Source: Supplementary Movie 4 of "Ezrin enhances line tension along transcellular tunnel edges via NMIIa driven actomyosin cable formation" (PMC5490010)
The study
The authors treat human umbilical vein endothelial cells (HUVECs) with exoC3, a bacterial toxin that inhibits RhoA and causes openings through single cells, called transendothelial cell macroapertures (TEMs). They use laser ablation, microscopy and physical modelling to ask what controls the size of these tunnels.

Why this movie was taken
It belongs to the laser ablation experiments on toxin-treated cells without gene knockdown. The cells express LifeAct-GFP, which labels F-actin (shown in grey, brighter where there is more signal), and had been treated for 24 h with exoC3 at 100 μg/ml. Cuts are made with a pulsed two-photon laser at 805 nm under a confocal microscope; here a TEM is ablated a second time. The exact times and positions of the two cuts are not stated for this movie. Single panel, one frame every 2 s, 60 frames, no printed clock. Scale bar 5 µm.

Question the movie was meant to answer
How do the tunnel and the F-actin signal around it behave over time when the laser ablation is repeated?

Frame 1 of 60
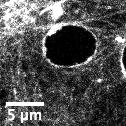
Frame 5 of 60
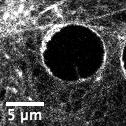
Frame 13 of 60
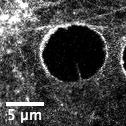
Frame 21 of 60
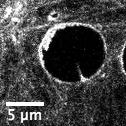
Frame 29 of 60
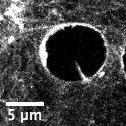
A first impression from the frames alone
Protrusions repeatedly start at one rim site, as if the cell had a local actin pacemaker. Seen: a thick, hooked F-actin segment is present here in frames 1-2, and a new sheet erupts at nearly the same place at frames 16-17. A third burst, the lobe, grows there at frames 49-58. The rest of this rim is smoother between bursts. A faint fibre meets the rim close to this spot for most of the movie, including after the probable recording break. Known: Arp2/3-driven membrane waves close these tunnels in earlier TEM work. Inference: the fibre-rim junction may hold nucleators, an adhesion or a tension anchor that restarts assembly, so closure attempts are not placed at random and do not start at the wounded edge. The notes describe a bias toward this side but not repeated initiation at one structural landmark.

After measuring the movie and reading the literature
Three closing sheets arise in one arc
In one hole through a blood-vessel cell, all three large actin sheets that began to re-cover it lay on the same upper-left stretch of edge, but not at one fixed spot marked by a fibre: the second was seen 1.1 to 1.4 µm from the others and then slid along the edge.

No test here can establish a pacemaker. That would need the fibre cut, actin nucleators imaged, and many tunnels. What can be tested is position, and it goes partly against the claim.

When RhoA is blocked, endothelial cells open holes that later close by thin actin sheets growing from the edge. In this one tunnel, 3 of 3 large sheets lie on the upper-left arc of the rim. Two are within 0.4 µm of each other in image coordinates. The second, starting in frames 15-16, is 1.1 to 1.4 µm away and then slides 2.0 µm along the edge in 28 s. The first was already present when the movie began, so only two starts are seen, on either side of a recording break where the background cannot be registered. No rhythm can be read from that.

The fibre runs almost tangent to the rim. Its contact is stable only in frames 33-50, where it matches the third sheet; a small tooth near that place in frames 31-32 also favours the claim. Against it, five other projections start elsewhere, including a bright-based filament on the cut edge, and the continuation of the fibre line on the right gives no sheet. With eight random starts, three fall as close together as these in 35% of simulations over the whole rim, and in 96% over about a third of it.

Why this arc is favoured is open. Dense cytoplasm is a candidate: the first two sheets lie in or beside the brightest part before the second cut, and in the ezrin-depleted cell of Movie 9 the densest cytoplasm and the first sheet are both at 20°. But the third sheet starts beside only moderately bright cytoplasm, the brightest strip after the second cut makes none, and Movie 9 later makes a sheet on the other side. Movie 1 and Figure 1d fit loosely, by eye.

The paper describes closing waves and uses this movie only for renewed widening. Uneven WAVE complex on closing rims and repeated, sideways-travelling lamellipodia are known. I therefore read this as a new case of a known kind. The sheets, their positions and the sliding are seen; branched actin as their basis, and any role of fibre or density, are untested here.

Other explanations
1. Fibre contact as a local pacemaker, about 7%. For: burst 3 starts at the contact; burst 1, burst 3 and the frame 31-32 tooth lie within about 0.5 µm in image coordinates. Against: burst 2 lies 1.1-1.4 µm off; five other projections start elsewhere; the right-hand continuation of the fibre line (36-70°) forms no sheet in 60 frames (at most 0.01 µm inward signal), although a small tooth near 57° appears in frames 31-32. Two visible onsets across a break give no period.
2. A weak, non-rhythmic effect of the fibre on where sheets start, about 10%. Same evidence; 1 of 2 visible onsets.
3. Persistence of burst 1 feeding burst 2, about 5%. For: residual thickening at 148-170° in frames 3-12.
4. Artefact, about 3%. No repeated frames; within-recording shifts are 0-0.5 px, or 1.7 px after the second cut.
Chance clustering (part of the best reading): some 3 random starts fall within 1.4 µm of a 24 µm rim in 8% (5 projections), 15% (6) and 35% (8) of simulations; restricted to 35% of the rim, 46%, 68% and 96%. The 35% was my choice. Eight were counted.

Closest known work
Nearest opened: PMC5490010 (source; passages and Figures 1-2): closure by local lamellipodia-like waves. Same process; initiation sites not analysed in what I read.
PMC8185649 (opened, passages): WAVE complex is enriched at tunnel edges and at faster, flattening parts of a closing rim, so uneven protrusion is known; attributed to curvature, not fibres.
PMC3914813 (opened, passages): noise-driven, repeated lamellipodia and reports of protrusions travelling along the perimeter; ordinary cell edge and model, not a tunnel.
PMC10959525 (opened, passages): tunnels open at the thin periphery and cycle; no sheet-origin map in passages read.
PMC7815704, PMC4320108: abstracts only. PMC5620373: not available. Maddugoda 2011: not found.
Left as new: only a described case, one tunnel with three sheets in one arc across two cuts.

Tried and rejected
- Automatic fibre-rim contact: unstable (50-132°); used only in frames 33-50. At frame 2 it gave 104-112° and at frame 16 no contact within 4 px.
- Registration across the 30/31 break: failed (12.5, 7.9 px).
- Hull-minus-hole area as burst size: dominated by filament and spike.
- Inward sector signal: weak for bursts 1-2; rim-peak positions used instead.
- Density as the cause: contradicted by burst 3 and the bright right strip.
- Movie 1 is by eye in phase contrast, where a thick cell body can brighten a nearby edge; Figure 1d is by eye.

